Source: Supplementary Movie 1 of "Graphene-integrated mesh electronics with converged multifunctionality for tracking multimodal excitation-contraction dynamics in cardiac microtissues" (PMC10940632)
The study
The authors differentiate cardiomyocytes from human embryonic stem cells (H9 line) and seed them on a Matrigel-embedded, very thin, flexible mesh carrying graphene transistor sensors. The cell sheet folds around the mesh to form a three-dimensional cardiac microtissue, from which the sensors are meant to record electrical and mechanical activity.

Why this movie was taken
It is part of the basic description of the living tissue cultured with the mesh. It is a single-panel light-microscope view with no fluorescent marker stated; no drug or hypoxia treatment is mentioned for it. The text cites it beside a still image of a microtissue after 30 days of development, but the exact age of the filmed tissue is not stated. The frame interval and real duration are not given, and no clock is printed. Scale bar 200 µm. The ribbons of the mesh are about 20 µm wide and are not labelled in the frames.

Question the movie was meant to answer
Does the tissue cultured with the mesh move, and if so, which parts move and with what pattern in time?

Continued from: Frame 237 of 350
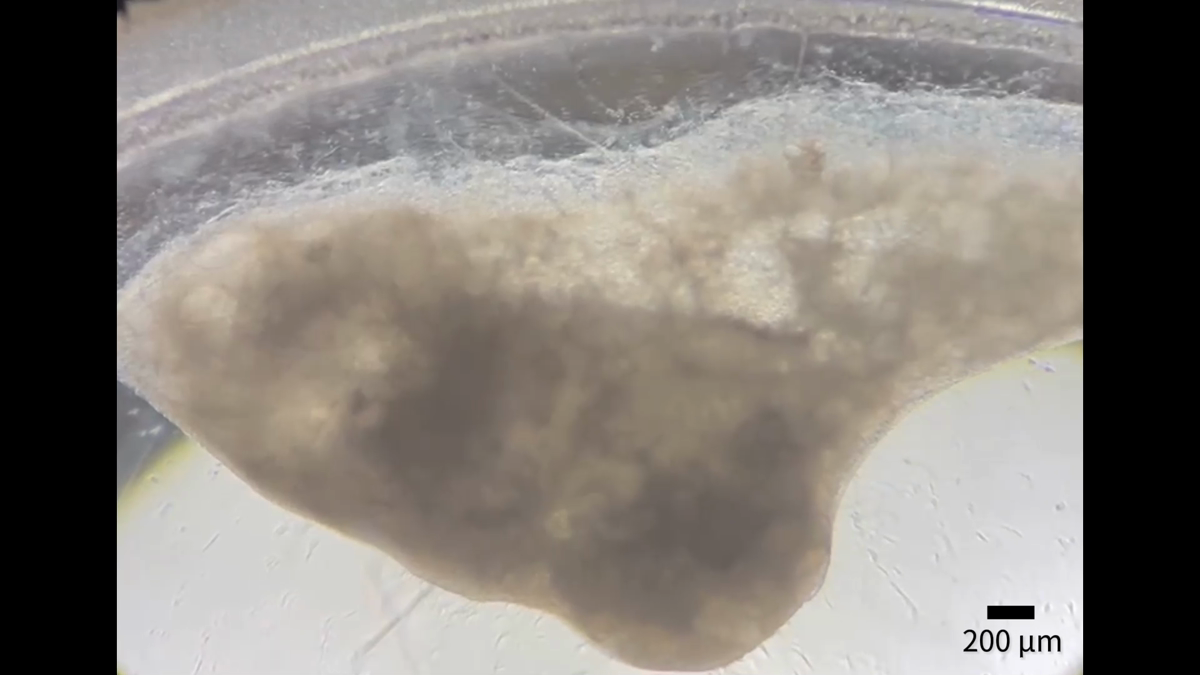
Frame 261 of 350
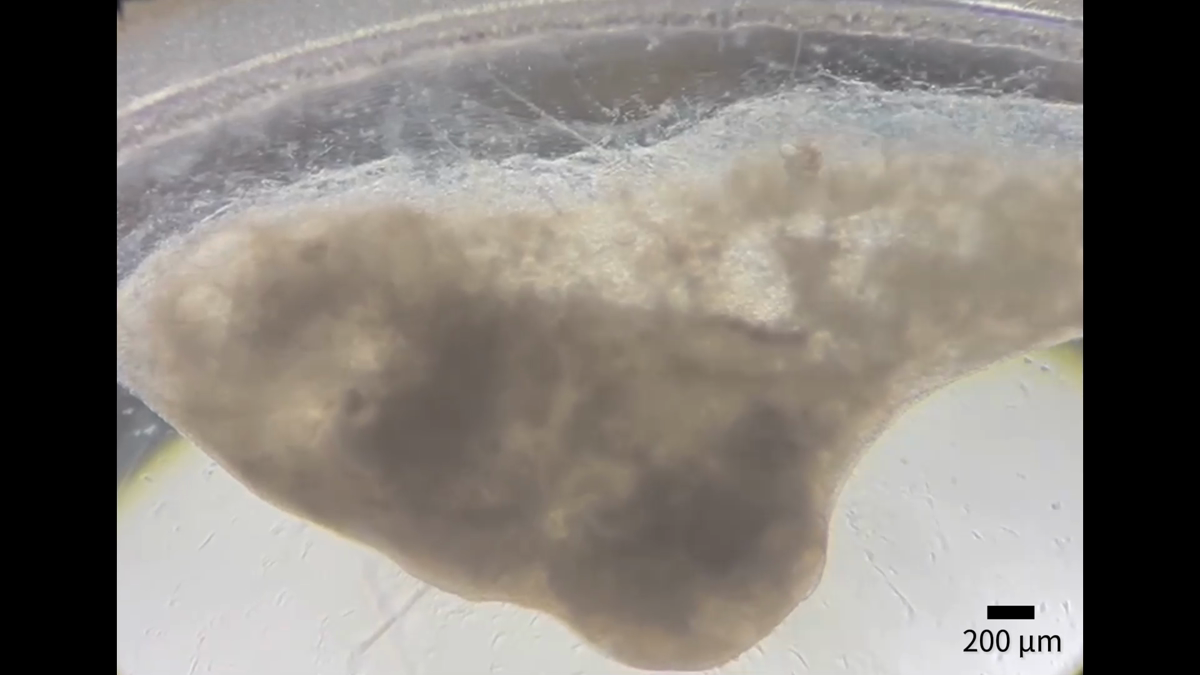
The tissue makes one clear beat in this interval and otherwise rests. From about frame 249 to 258, peaking at 252, the lobe's side facing the concave margin moves in by about 33 µm and bulges over its notch, then relaxes. It begins about 30 frames after the previous contraction began, the longest spacing so far but still close to the others, as a steady pacemaker would give. The arm moves about 14 µm toward the middle, the free margin about 19 µm toward the lobe, and the tapered end's margin about 9 µm inward, all in the same frames. The calcium rise that drives this is probably just as widespread, with cross-bridges detaching well before the long rest ends.

After the beat, the tapered end's spots and the knot beside the fringe sit up to about 30 µm toward that end, but dish scratches shift with them. The view has drifted, so this is not contraction. The light edge beneath the arm darkens around the beat and again after it, so it is an unreliable marker of beat timing.

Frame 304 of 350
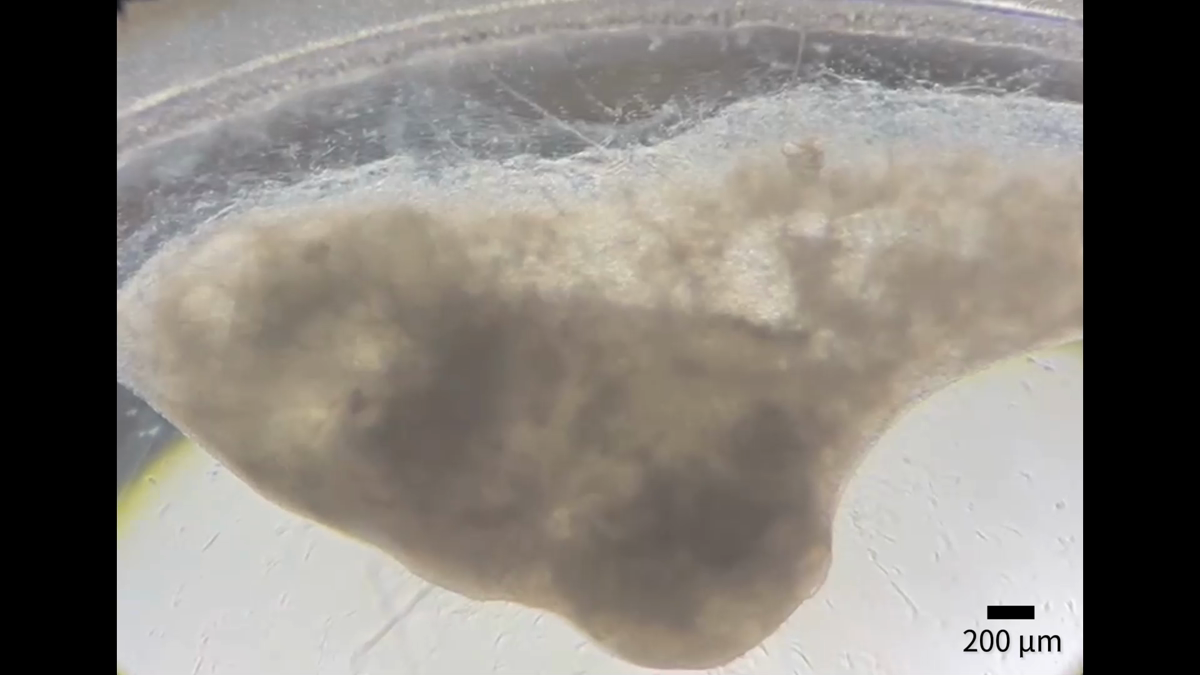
The tissue beats once fully and is starting another contraction as the interval ends. The full beat runs from about frame 276 to 284, peaking at 280, when the lobe's side facing the concave margin has moved in by about 40 µm over its notch. The next begins at about 303, and by the end that side has risen roughly 10 µm. Onsets are 27 frames apart and the previous beat fits the same spacing, so no beat has been skipped. The arm and the free margin move toward the middle with the full beat, by 15–20 µm, and begin to move again at the end. Each beat is therefore probably one depolarisation spreading through coupled muscle and raising calcium almost everywhere at once.

Between about frames 264 and 277 the tapered end and the wall-side landmarks sit some 15 µm away from the lobe, then come back. Dish scratches beside them move in the same way while those near the lobe do not, so the image is slightly distorted, probably by refraction or a tilted view. This is far slower than a beat and ends as the next one rises, so it could be mistaken for tissue recoil.

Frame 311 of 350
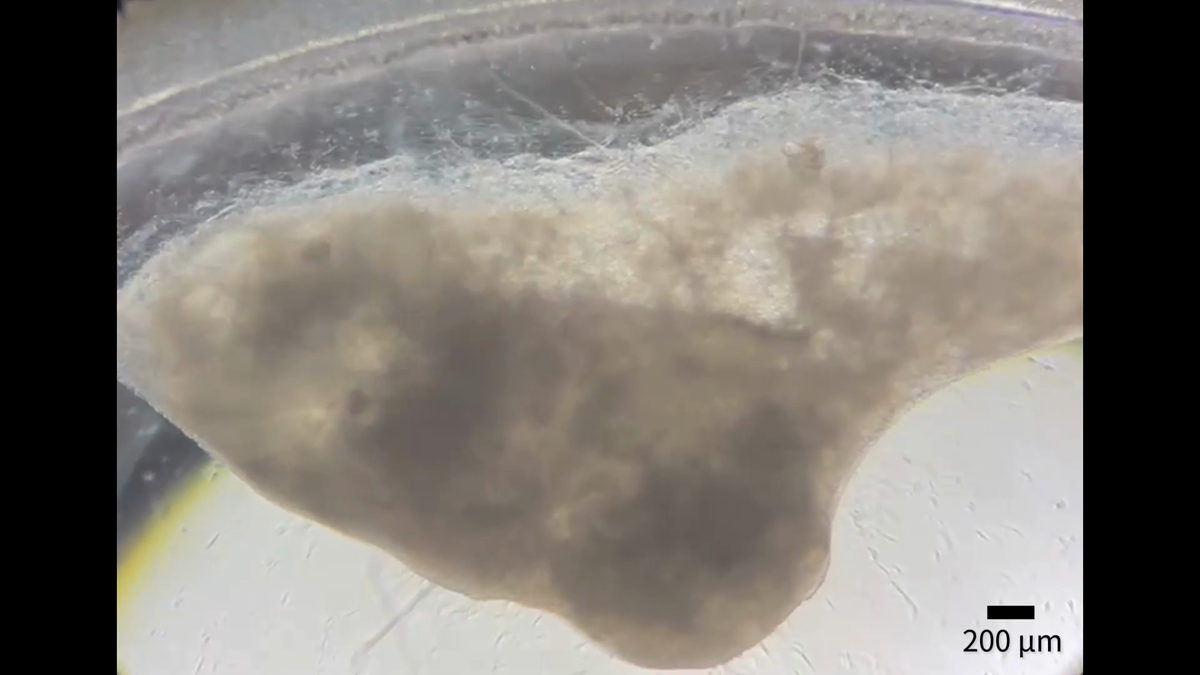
The tissue completes most of a contraction in these nearly consecutive frames. The lobe's side facing the concave margin is drawn in further until frame 307, reaching nearly 50 µm from rest as it bulges over the sharpened notch. It then falls back quickly and is within about 10 µm of its resting place at the end. The whole movement from first lift takes about eight frames, less than a third of the 26–30-frame spacing. Calcium has probably peaked and is being removed, so cross-bridges are detaching and stretched tissue recoils.

The arm moves about 13 µm toward the middle and the free margin beside the lobe about 18 µm toward it, both peaking with the lobe and returning with it, so the beat is shared by most of the tissue. The tapered end's margin moves less than 10 µm and its interior spots hardly at all.

Beneath that end, the light edge is steady during shortening and starts to retreat only as the lobe relaxes, by more than 150 µm by the end, while the tissue margin stays put. A similar retreat came before an earlier beat, so a fixed link to contraction is unlikely.

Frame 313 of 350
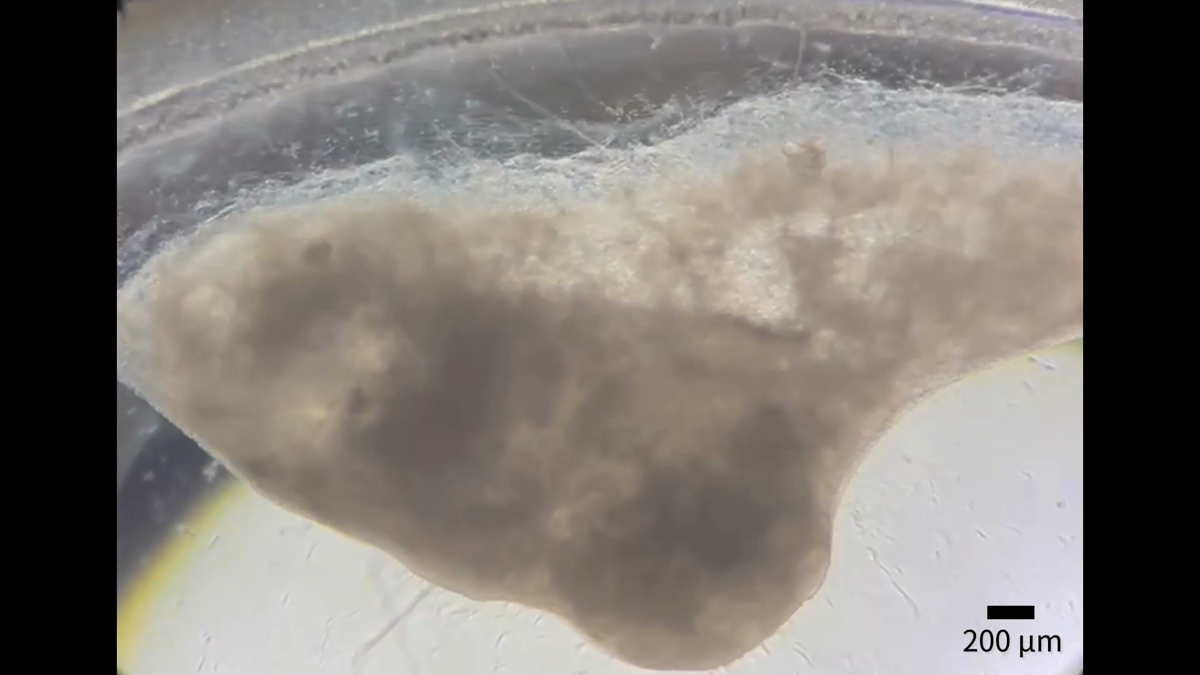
The tissue finishes relaxing. The last few micrometres of the lobe's inward shift disappear, its bulge flattens and the notch facing the concave margin is shallow again. The arm and the free margin beside the lobe are also back within about 2 µm of rest. The beat has therefore lasted about nine frames from first lift to rest, with relaxation taking somewhat longer than shortening. That asymmetry is expected when calcium is released quickly but removed more slowly, though stiffness of the matrix also shapes the return.

The tapered end's spots and pale patch and the knot beside the fringe do not move appreciably. The light edge beneath the tapered end retreats steadily by a further 100 µm or so along a stationary tissue margin. That one-way change, far larger than any tissue movement and occurring as the muscle comes to rest, fits a shift in illumination, camera or medium.

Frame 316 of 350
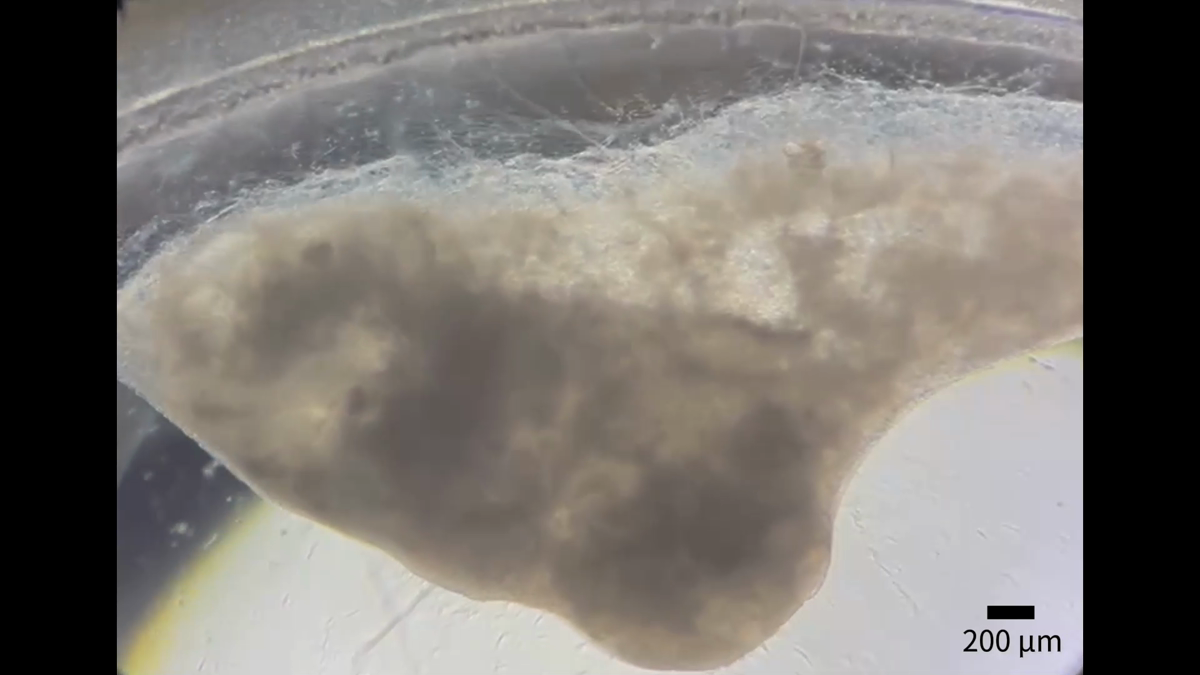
The tissue is at rest. The lobe, its shallow notch and the arm hold their positions, so this is the pause that follows the beat, about nine frames after its peak. Calcium is probably low again and few cross-bridges are attached. The slight bulge that remains beside the notch is the lobe's resting outline, not held tension, since it matches the outline just before the beat began.

The tapered end's spots and pale patch and the knot beside the fringe stay still. The light edge beneath the tapered end retreats by roughly another 150 µm, and its rim also shows more beneath the arm, while both tissue margins hold. A change on both sides, during muscle rest, points to the shared light path rather than local shortening.

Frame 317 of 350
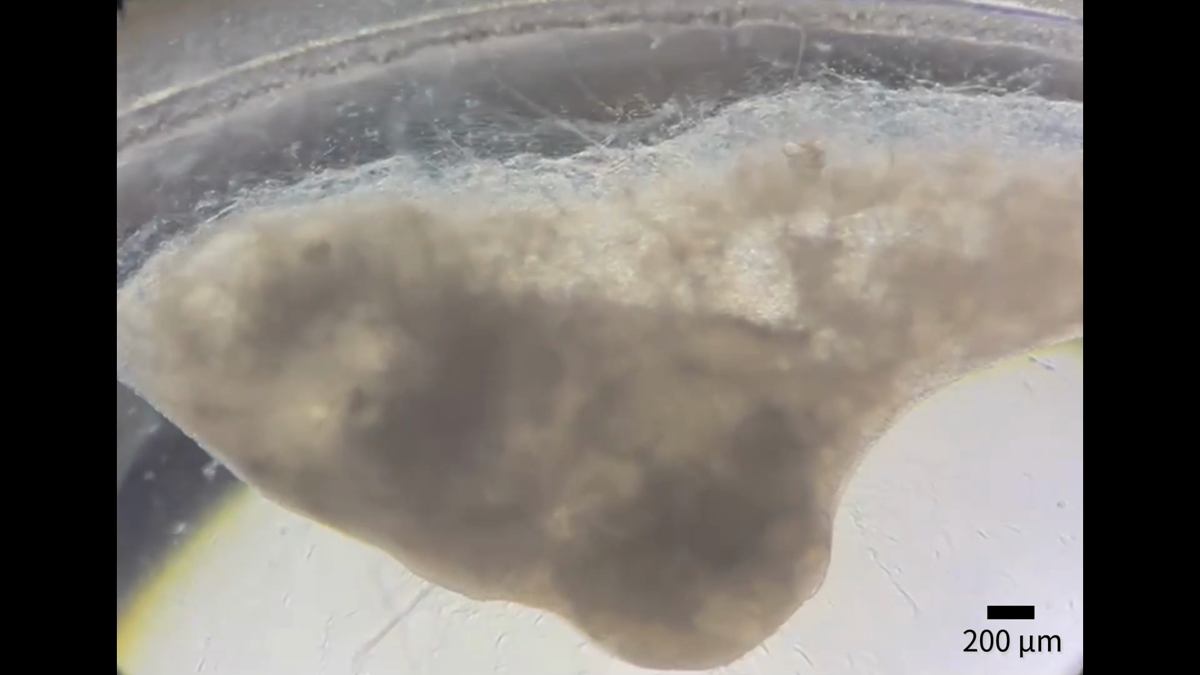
The tissue stays at rest over this single frame step. The lobe, its notch and the arm are unchanged, as expected about ten frames after a beat's peak, when the muscle is relaxed and pacemaker-like cells have far to depolarise before the next one.

The light edge beneath the tapered end stops retreating and jumps back outward by roughly 100 µm, blurring as it goes, while the tissue margin, dark spot and pale patch beside it stay in place. The tissue there is therefore not being pulled. In an earlier beat a similar reversal came during shortening, but here it occurs with the muscle relaxed, so the light edge moves independently of contraction.

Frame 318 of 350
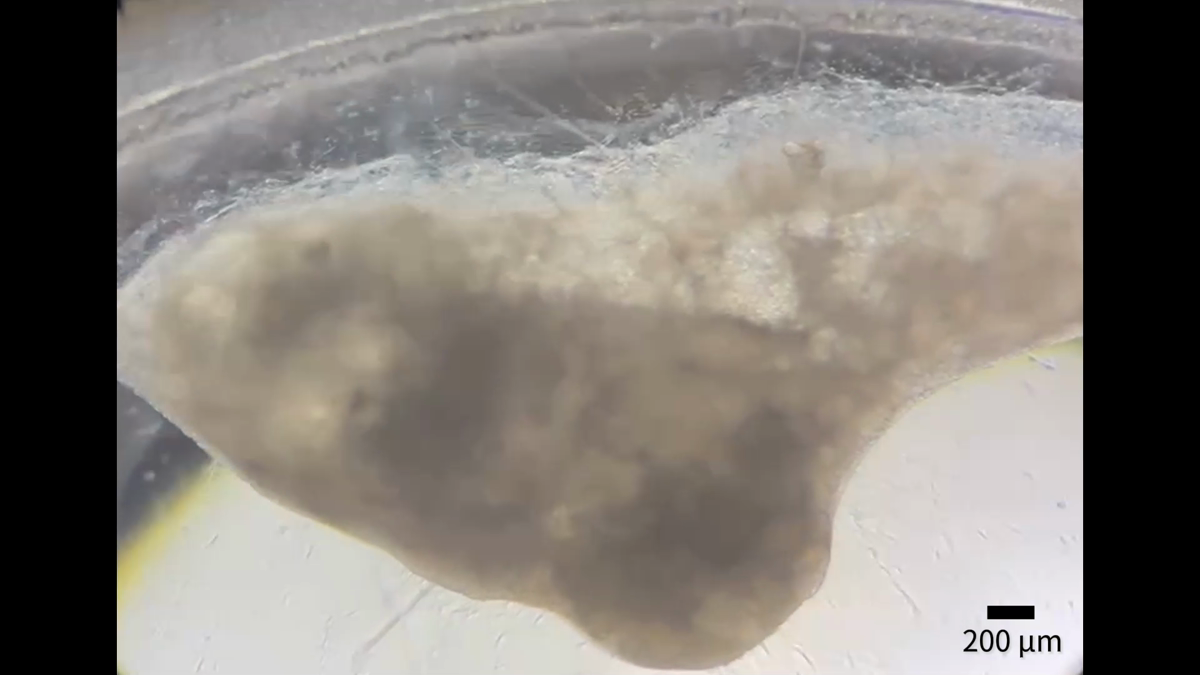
The tissue remains relaxed in this single step. The lobe's tip, its notch and the concave margin hold, about eleven frames after the last peak, so this is an ordinary part of the pause between beats.

The light edge beneath the tapered end continues the outward jump, advancing by roughly another 150 µm. The tissue margin, dark spot and pale patch beside it stay put, as do specks on the dish, which simply pass from shadow into light. Cardiomyocytes are therefore not pulling this end. The quick return after a slower retreat would fit a light path, camera or liquid surface moving back to where it was, and nothing in this step ties it to contraction.

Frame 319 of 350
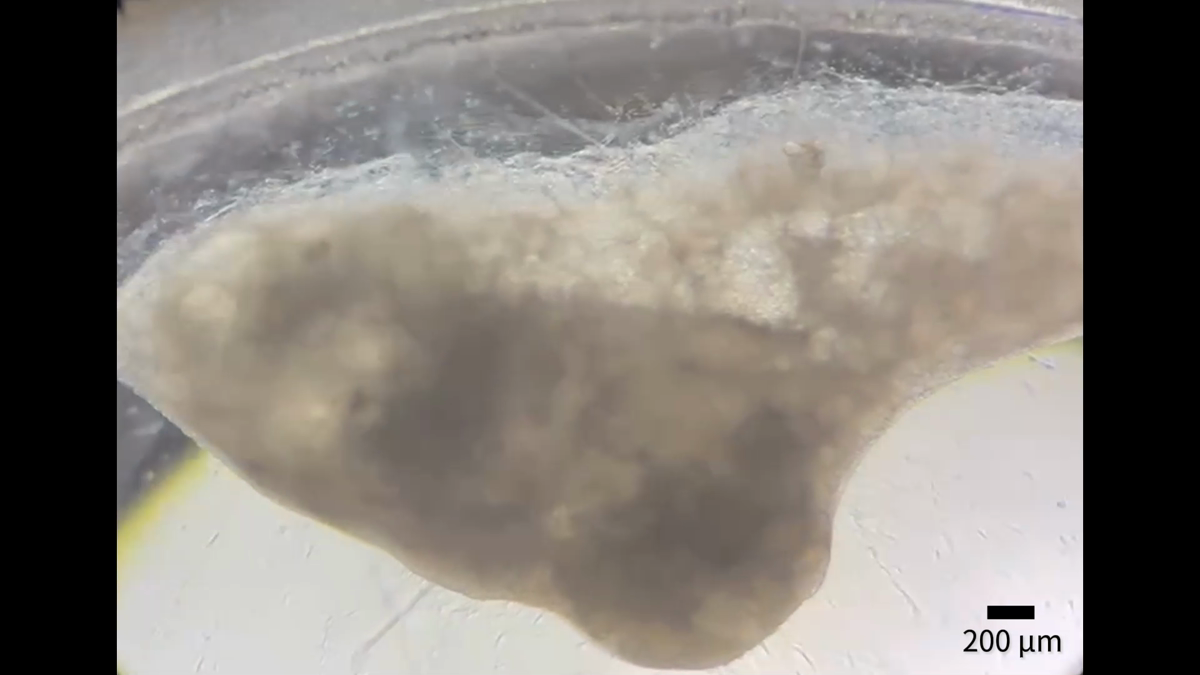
The muscle still neither shortens nor relaxes, about twelve frames after the last peak and not yet halfway through a typical cycle. The lobe, its notch and the arm match the previous frame, which is the expected behaviour of relaxed tissue waiting for the next pacemaker depolarisation.

The tapered end is also mechanically still, since its dark spots, pale patch and margin hold their places. The light edge beneath it keeps moving outward, but by only about 85 µm, against roughly 150 µm in the step before. A fast return that then slows would fit a liquid surface settling, a shifting lamp or a moving camera. With no tissue landmark moving alongside it, this is not evidence of cardiomyocyte contraction.

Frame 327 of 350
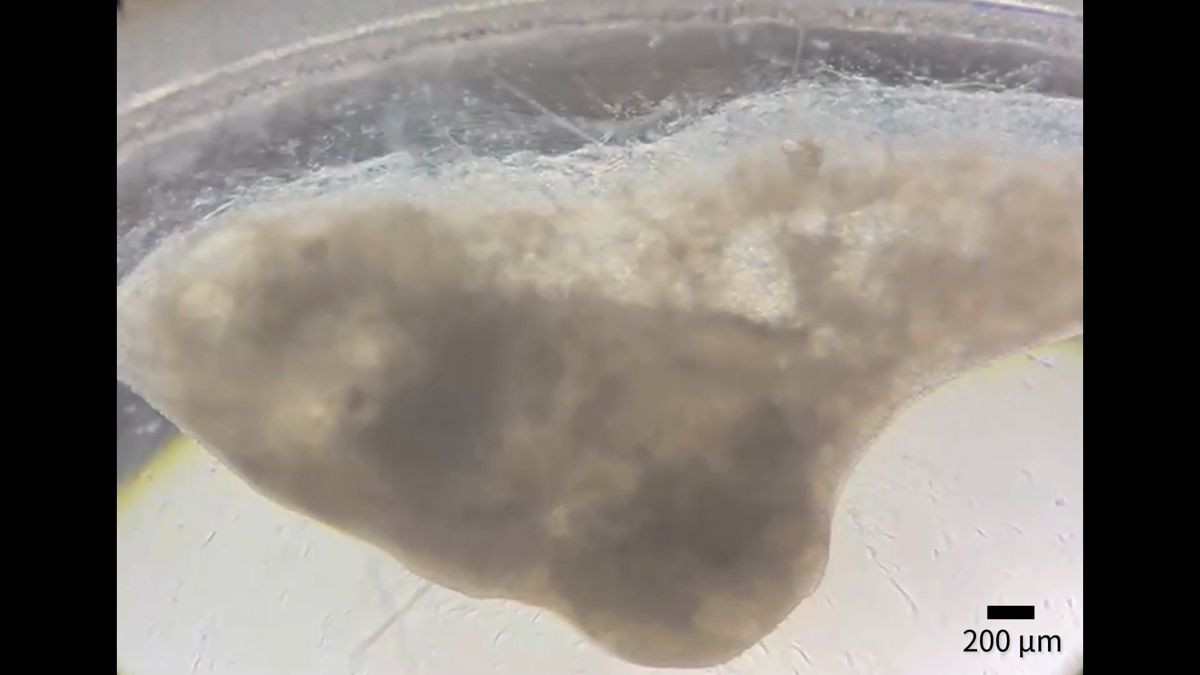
The tissue rests throughout this interval. The lobe's tip and notch, the arm and the free margin show no inward pull, about 12 to 20 frames after the last peak, so the muscle is in the long pause that separates beats. The muscle is probably relaxed and low in calcium, while pacemaker-like cells depolarise toward threshold. With beats spaced 26–30 frames, the next contraction should start within several frames.

The tapered end's dark spots and pale patch stay nearly in place, as does the knot beside the fringe, apart from a slow drift of the view. Beneath that end, the light edge advances, briefly steps back by about 60 µm, then advances again to where it was before its long retreat. It does so along a still margin and during muscle rest, so its movement is not produced by contraction at that moment.

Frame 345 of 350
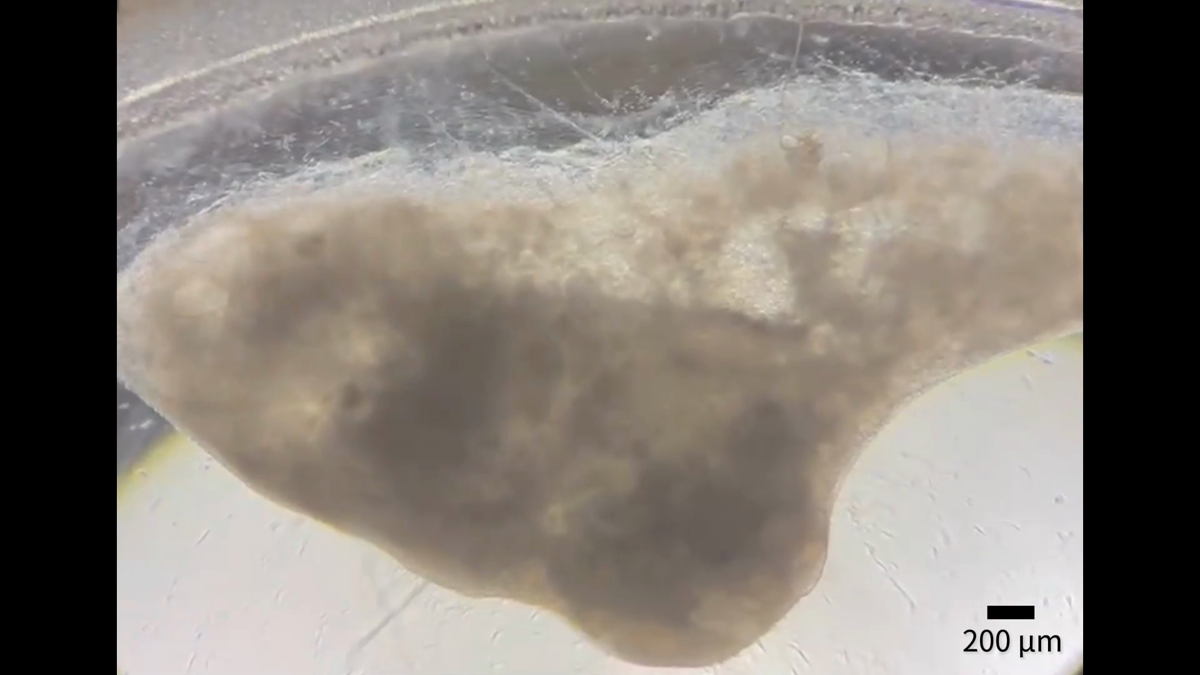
The tissue beats again, where the rhythm placed it. From about frame 329 the lobe is drawn in; at frames 332–333 its side facing the concave margin has moved about 30 µm and bulges over a sharper notch, and it is back at rest by about 338. The onset comes 26 frames after the previous one, within the 26–30-frame range of all earlier beats, which supports one dominant pacemaker-like group triggering calcium rises in coupled cardiomyocytes. The arm moves about 13 µm toward the middle and the free margin beside the lobe about 19 µm toward it in the same frames, so the contraction is again shared across the tissue. The lobe then rests in the same outline it had before the beat.

Over the same interval the tapered end's dark spots, the knot and the fringe end up about 10–20 µm away from where they began and do not recoil as the muscle relaxes. Dish scratches beside the wall and the tapered end shift with them, more than those near the lobe do, so this is refraction or a moving view, which hides the smaller twitch of the tapered end in this beat.

